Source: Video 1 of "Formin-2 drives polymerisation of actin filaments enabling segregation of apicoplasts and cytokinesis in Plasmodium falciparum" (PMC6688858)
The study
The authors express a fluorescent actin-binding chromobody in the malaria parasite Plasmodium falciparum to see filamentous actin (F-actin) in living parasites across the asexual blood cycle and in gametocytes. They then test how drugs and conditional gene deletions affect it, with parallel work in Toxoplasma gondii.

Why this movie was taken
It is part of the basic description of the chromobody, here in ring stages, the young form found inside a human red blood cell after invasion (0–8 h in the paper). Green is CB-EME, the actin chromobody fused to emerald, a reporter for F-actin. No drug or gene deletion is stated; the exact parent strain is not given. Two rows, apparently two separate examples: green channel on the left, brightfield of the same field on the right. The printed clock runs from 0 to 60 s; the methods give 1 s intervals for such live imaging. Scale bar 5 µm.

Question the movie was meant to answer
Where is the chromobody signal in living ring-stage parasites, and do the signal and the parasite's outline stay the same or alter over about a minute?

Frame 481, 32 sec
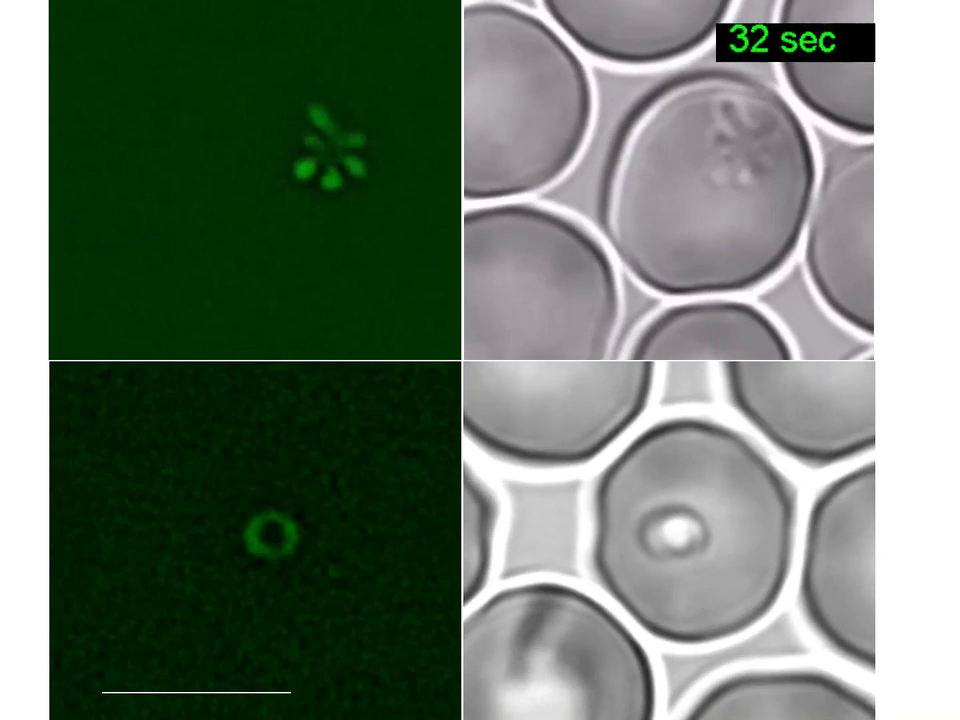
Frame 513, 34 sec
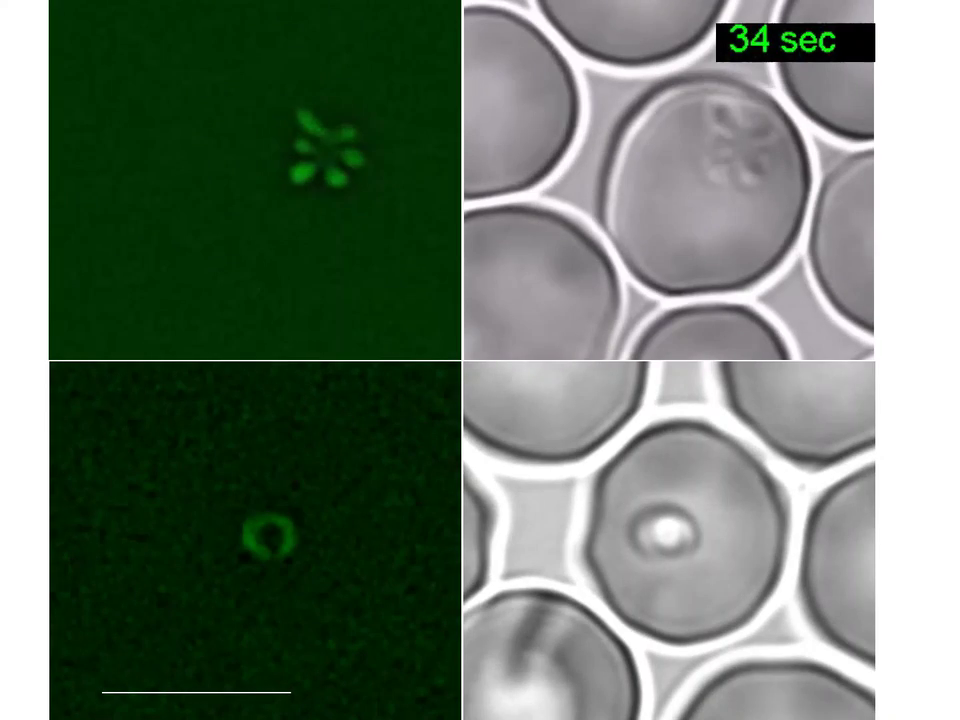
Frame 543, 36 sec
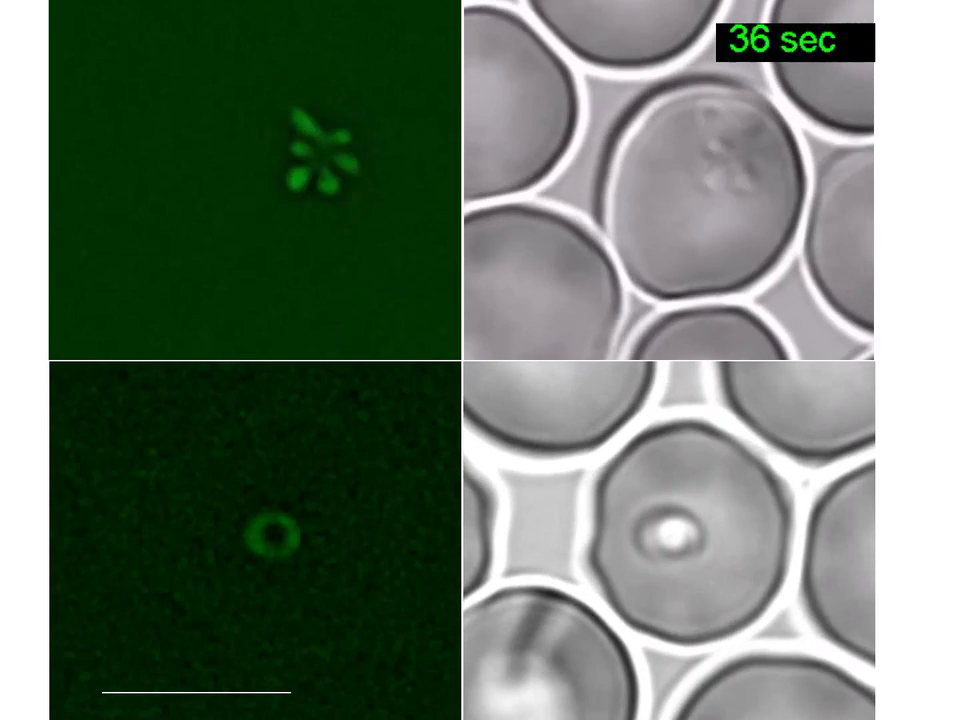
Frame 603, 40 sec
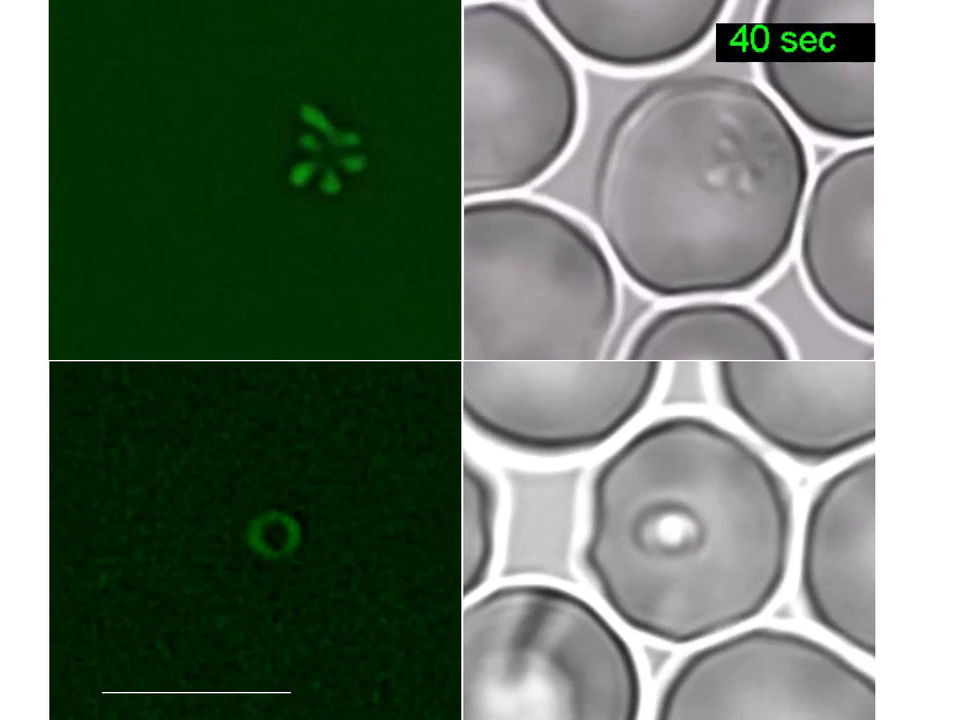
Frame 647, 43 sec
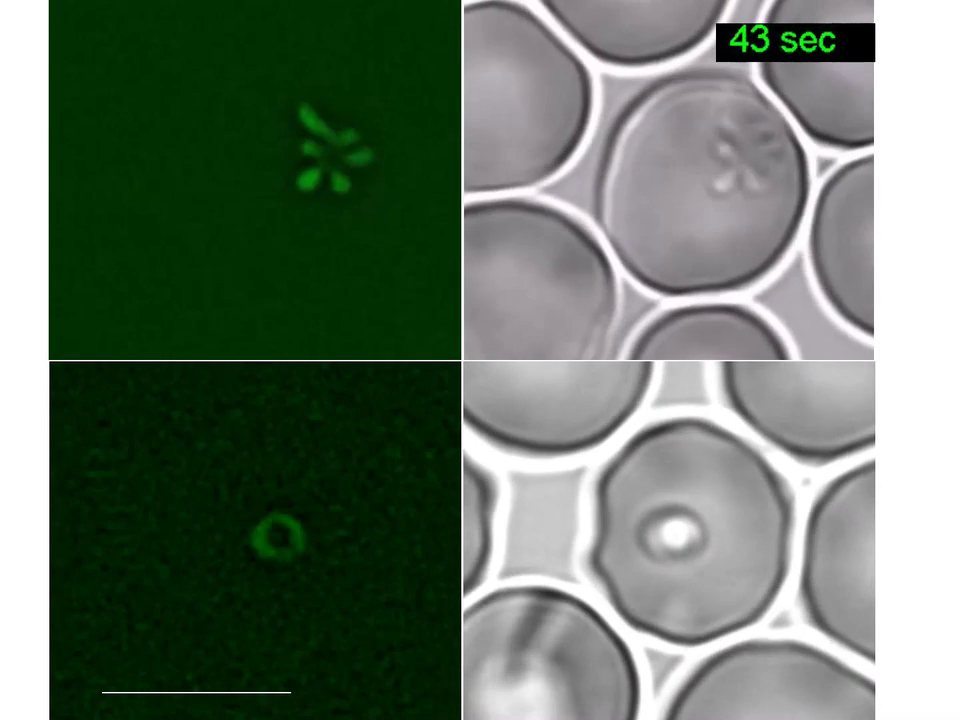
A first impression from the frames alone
One infected red cell goes from smooth to faceted and notched in about 30 s while its parasite keeps its ring. Frames: the host margin is smooth and rounded at the start, becomes blunt-cornered by the mid-30s, and has a notch with a small point plus a step along the lower margin by the mid-50s. The change is progressive and does not reverse before the movie ends. The ring inside shows no matching deformation. Established knowledge: red cells can turn into spiculated echinocytes under light or oxidative damage, near glass, or on ATP loss. Inference: this looks like an early echinocyte-like change, perhaps favoured by infection or by illumination of the fluorophore. The background says nothing about host shape, and it could limit how parasite movement is read in illuminated cells.

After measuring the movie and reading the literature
Infected red cell wrinkles while being filmed
During one minute of imaging, one of two filmed red blood cells holding a young malaria parasite goes from smooth to knobbly, probably the common spiky-cell (echinocyte) change that red cells undergo under many stresses, while the visible edges of the four neighbours that could be measured do not.

What remains untested comes first: nothing here shows why the cell changes. No dark control, light-dose series, infected-versus-uninfected count or 3D view exists in these files, and the change was seen in 1 of 2 ring hosts and 0 of the 5 other movies opened.

The observation itself is sound. A red cell carrying a compact ring is smooth at first and knobbly at the end. The 914 file frames hold 61 real images. Concave turning of the host margin is near its baseline for about 30 s, passes three standard deviations at 36 s and ends about five times higher (11.7 to 59.5 degrees). A different curvature measure on the same images rises from 1.0 to 15.9 degrees per 100 px, while 0 of 4 neighbour arcs rise. This argues against field-wide focus drift, though not against tilt of this cell alone. The neighbour arcs are short, and one reaches 5.6, so the host stands clear of them only after about 40 s. The left-flank lobe deepens in place, and a bright spot grows in the lower part of the cell, as a face-on bump would (inference). Projected area hardly changes. One roughness measure responds only at 51 s.

The best reading is early echinocyte change, or crenation. This is ordinary red-cell behaviour. The same study shows spiny cells with no visible green parasite beside gametocytes in Video 5 and Figure 1F. Elsewhere human red cells turn echinocytic within 30 s through PIEZO1 activation and after electroporation. The speed is therefore not unusual.

Illumination is plausible as a trigger: displayed green intensity falls by roughly half to 60% over the minute, which suggests bleaching. But neighbours presumably under the same light stay smooth. Infection alone is also insufficient, since the other ring host ends smooth. With one changing cell, special vulnerability of infected cells is a guess. A cropped cell at the left edge may also change late, but that trace is inconclusive.

The paper does not mention host shape; its text and legend concern parasite shape. Figure 1C shows what appears to be the same host while still smooth. For the movie's question this is a mild caution: by its second half this host is no longer in its starting state, though the ring persists by eye. I score it low: real and measured, but probably a common preparation effect, in one cell.

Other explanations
Focus drift or tilt of a smooth cell: about 9%. For: the host drifts and its edge strength falls (0.843 to 0.800). Against: four neighbour arcs do not change and lobes stay fixed in angle. Tilt of this one cell is not excluded without 3D.
Squeezing by neighbours: about 5%. For: cells are packed and flatten at contacts; the early blunt corners may be partly this. Against: the deepest lobes face the cell-free gap.
Parasite pushing or pulling the membrane: under 5%. Against: by eye the ring stays inside, away from the lobes, and keeps its form. The green-to-brightfield registration is unknown, so the offset in a check is not a true distance.
Compression or deconvolution artefact: about 1%. The change builds over about 25 images and is absent from the measured neighbours.

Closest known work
Nearest opened: PMC10113305 (passages). Human red cells in RPMI become echinocytic in under 30 s with 5 µM Yoda1 through PIEZO1/calcium, on video. Same: the echinocyte change within tens of seconds. Differs: drug trigger. Left as new: only that one ring-infected host does this undrugged during imaging, with no cause shown.
PMC10097772 (passages opened): electroporated red cells shrink slightly and become spiculated echinocytes, linked to ATP loss; photodynamic damage is named as a stress causing swelling and lysis, not crenation. Same: single-cell video of crenation. Differs: trigger, and shrinkage.
PMC8184214 (abstract in search listing only, not opened): echinocytosis was assessed around P. falciparum invasion. Differs: invasion rather than an established ring.
My searches for light-triggered crenation of red cells or ring hosts found no match; the last search did not run. Grüring et al. 2011, cited by the source for ring shape change, was not found or opened.

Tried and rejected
The first radial threshold trace leaked past the rim; its numbers are discarded. The top-row trace before about 50 s follows a faint rim badly and jumps in area at about 50 s, so only its smooth end state is used; its apparent smoothing (39 to 8 deg) is probably a tracing effect. Ring area and aspect ratio jump between images and are not used. The curvature method missed the left-edge cell and a separate trace was inconclusive. Possible waviness of upper-row cells in Video 5 is confounded by focus and cropping. The scale bar was not recovered, so sizes are in pixels.

